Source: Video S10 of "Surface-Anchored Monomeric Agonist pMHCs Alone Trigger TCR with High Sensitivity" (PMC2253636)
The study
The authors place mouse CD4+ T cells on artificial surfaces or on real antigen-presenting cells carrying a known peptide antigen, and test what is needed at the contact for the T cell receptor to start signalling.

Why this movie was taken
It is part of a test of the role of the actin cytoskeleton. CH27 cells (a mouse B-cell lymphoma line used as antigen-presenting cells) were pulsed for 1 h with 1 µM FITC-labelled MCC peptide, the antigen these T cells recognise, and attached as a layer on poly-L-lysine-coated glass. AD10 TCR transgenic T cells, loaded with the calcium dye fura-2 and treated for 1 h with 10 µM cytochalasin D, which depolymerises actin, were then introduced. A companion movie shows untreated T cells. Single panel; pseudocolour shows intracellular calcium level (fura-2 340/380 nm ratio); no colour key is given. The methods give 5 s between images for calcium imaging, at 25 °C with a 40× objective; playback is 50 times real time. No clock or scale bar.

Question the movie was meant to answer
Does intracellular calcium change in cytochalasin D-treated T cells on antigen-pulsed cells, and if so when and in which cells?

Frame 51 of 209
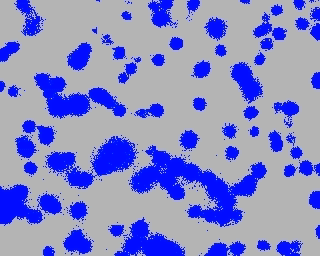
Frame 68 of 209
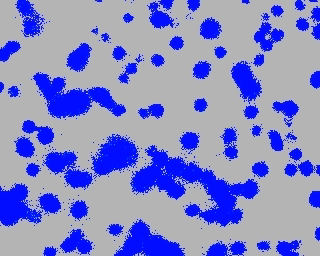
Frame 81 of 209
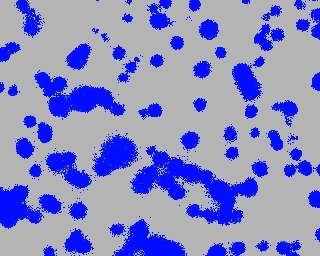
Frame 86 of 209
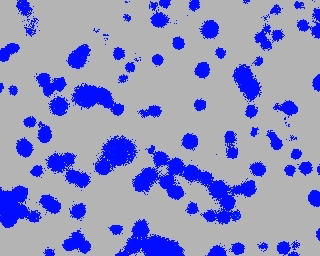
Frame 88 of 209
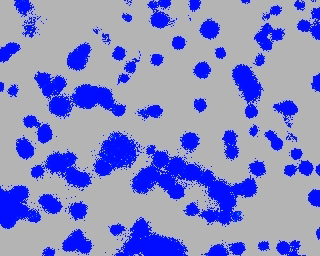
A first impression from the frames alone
Small cells above and below a large cell move one way in opposite directions, then park. Frames: the lower small cell shifts roughly half its diameter toward the neighbouring two-lobed pair between about frames 50 and 88, then stays there to the end. The upper small cell shifts a similar distance the other way, mostly between about frames 72 and 107, and also stays. The notes do not describe this. Free wobble or flow would more likely be reversible or shared in direction. Inference: unlabelled CH27 cells beneath may be moving, spreading or changing shape and carrying the T cells apart. The background says the T cells were drug-treated, so the CH27 cells may still have working actin. Residual T cell motility or slow rolling into a groove is also possible.

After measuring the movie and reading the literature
Two drug-treated T cells creep slightly apart
Two small T cells treated with an actin-blocking drug each shifted about half a cell width away from a larger cell between them, at different times and not in strictly opposite directions; the shifts are real but small, and why they moved cannot be told from this movie.

The test that would settle the cause, following or fixing the CH27 cells beneath, cannot be run: they are unlabelled and no such movie exists. What follows establishes movement, not mechanism.

T cells here were treated with cytochalasin D and stay blue, meaning low calcium. The first reader noticed small cells above and below a larger cell shift apart and stay.

Both cells do move. Relative to frames 40-48, the lower one shifts about 3.8 native pixels, half its 7.5-pixel diameter, mostly in frames 70-90, and stays by the two-lobed pair. The upper ends about 4 pixels away. Frame drift is at most 0.1 pixel and fixed neighbours moved 0.3. In that window these were 2 of 33 hand-seeded objects above 3 pixels; the median was 0.74.

The description needs correcting. The upper cell first edges 0.9 pixel towards the large cell, moves away near frame 75, reaches 3.2 at frame 107, falls back to 2.2 at 125, then creeps to 4.0. Only 1 of 2 cells parks. Directions differ by 130 degrees and steps correlate at 0.31, so one event pushing both apart is not supported. A speck or neck beside the upper cell blurs its early outline.

Comparison movies give mixed evidence. With a body filter over 70 frames, shifts above 3 pixels occur in 10 of 84 peaks here (inflated by clumps), 1 of 42 for drug-treated T cells without CH27, and 4 of 24 and 10 of 35 for untreated cells on CH27. Drug-treated cells without CH27 are stiller by median (0.54 versus 1.02 pixels, p 0.0007), but counts of large shifts do not differ significantly (p 0.10; strict tracker 2 of 17 versus 0 of 32, p 0.12, neither mover being a focal cell). Against a CH27 cause, untreated cells on poly-lysine without CH27 moved most, 24 of 55 and 10 of 26. Movement therefore does not need CH27, and grip on the surface may explain the differences.

I prefer passive displacement by the CH27 layer, but only at about 40%, with passive rolling or sticking at 37% and residual T cell motility at 11%. The large cell loses a lobe shortly before but does not push.

The paper reports absent calcium with contact kept, and plots no positions. Figure S8 was unavailable. The nearest opened paper shows cytochalasin D impairing T cell shape change and calcium on dendritic cells. What remains is two small, ordinary shifts of unknown cause.

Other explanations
1. Passive rolling, settling or sticking to neighbours with no CH27 activity: about 37%. For: the lower cell ends beside the pair; the upper cell is jerky and reversible while a speck or neck links it to its neighbour. Against: static neighbours did not settle.
2. Residual T cell motility: about 11%. For: untreated T cells move with or without CH27 (S9, S11), so an incompletely treated cell could. Against: round shape, slow; S12 drug-treated cells are almost still (1/42). S10 moved less than S9 by median (1.02 vs 2.0 px, p 0.005 and 0.0001), and 1/17 vs 9/18 over 40 frames (p 0.007); but one S9 count comparison was null (10/84 vs 4/24, p 0.51).
3. Release from the large central cell as it changes shape: about 8%. For: its mask falls from about 118 px at frame 45 to about 90 by 75 and a lobe disappears at about frame 60-66. Against: it shrinks, its centroid moves about 1 px, and area also depends on threshold.
4. Drift, focus or threshold artefact: about 3%. Against: drift at most 0.1 px, static references. It does bias the upper cell's outline at frames 50-70.
5. One coordinated event: about 1%. Against: 130 degrees, different timing, correlation 0.31.

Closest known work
Nearest opened: PMC4549951 (opened at passages): CD4 T cells pretreated with cytochalasin D on antigen-pulsed dendritic cells show impaired shape change and lower calcium. Same: drug on T cells before contact with live presenting cells. Differs: dendritic cells; no drift of rounded T cells in the passages read. What is left as new is only that 2 rounded, drug-treated T cells shifted about half a diameter on a CH27 layer, which is ordinary.
PMC2253636 (opened): the source experiment; calcium and contact, not displacement.
PMC3923750 (opened at passages): motile target cells engaged by CTLs in 3D gel; the partner moves, but no actin drug.
PMC7049817, PMC4883795, PMC7028084: title and abstract only.
Searches covered titles and abstracts only, so absence is weak evidence.

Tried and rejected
Mean-shift tracking merged touching cells and lost the lower cell. Joint partition tracking worked but was biased by the neck on the upper cell, hence the body-only filter. The strict automatic tracker misses both focal cells for most of the movie: its 2/17 large movers are (104,15) and (75,29), so that count describes other cells. Several large shifts in checks come from clumps or tracker hops (for example c68_67, c87_108, c60_29) and are not used as cell movement. Positive control: the body filter recovers the 3.5 px excursion of c130_84 and reversible 2-3 px excursions of c113_65, which the crop sheet also shows. Global drift and expansion of the large cell were tested and rejected. About 9% of object pairs lie as close as these two and the trio was chosen after viewing, so their closeness is weak evidence. My first draft leaned on S12 versus S10 alone; the S11 result (large movement without CH27) weakens that and the CH27 probability was lowered.

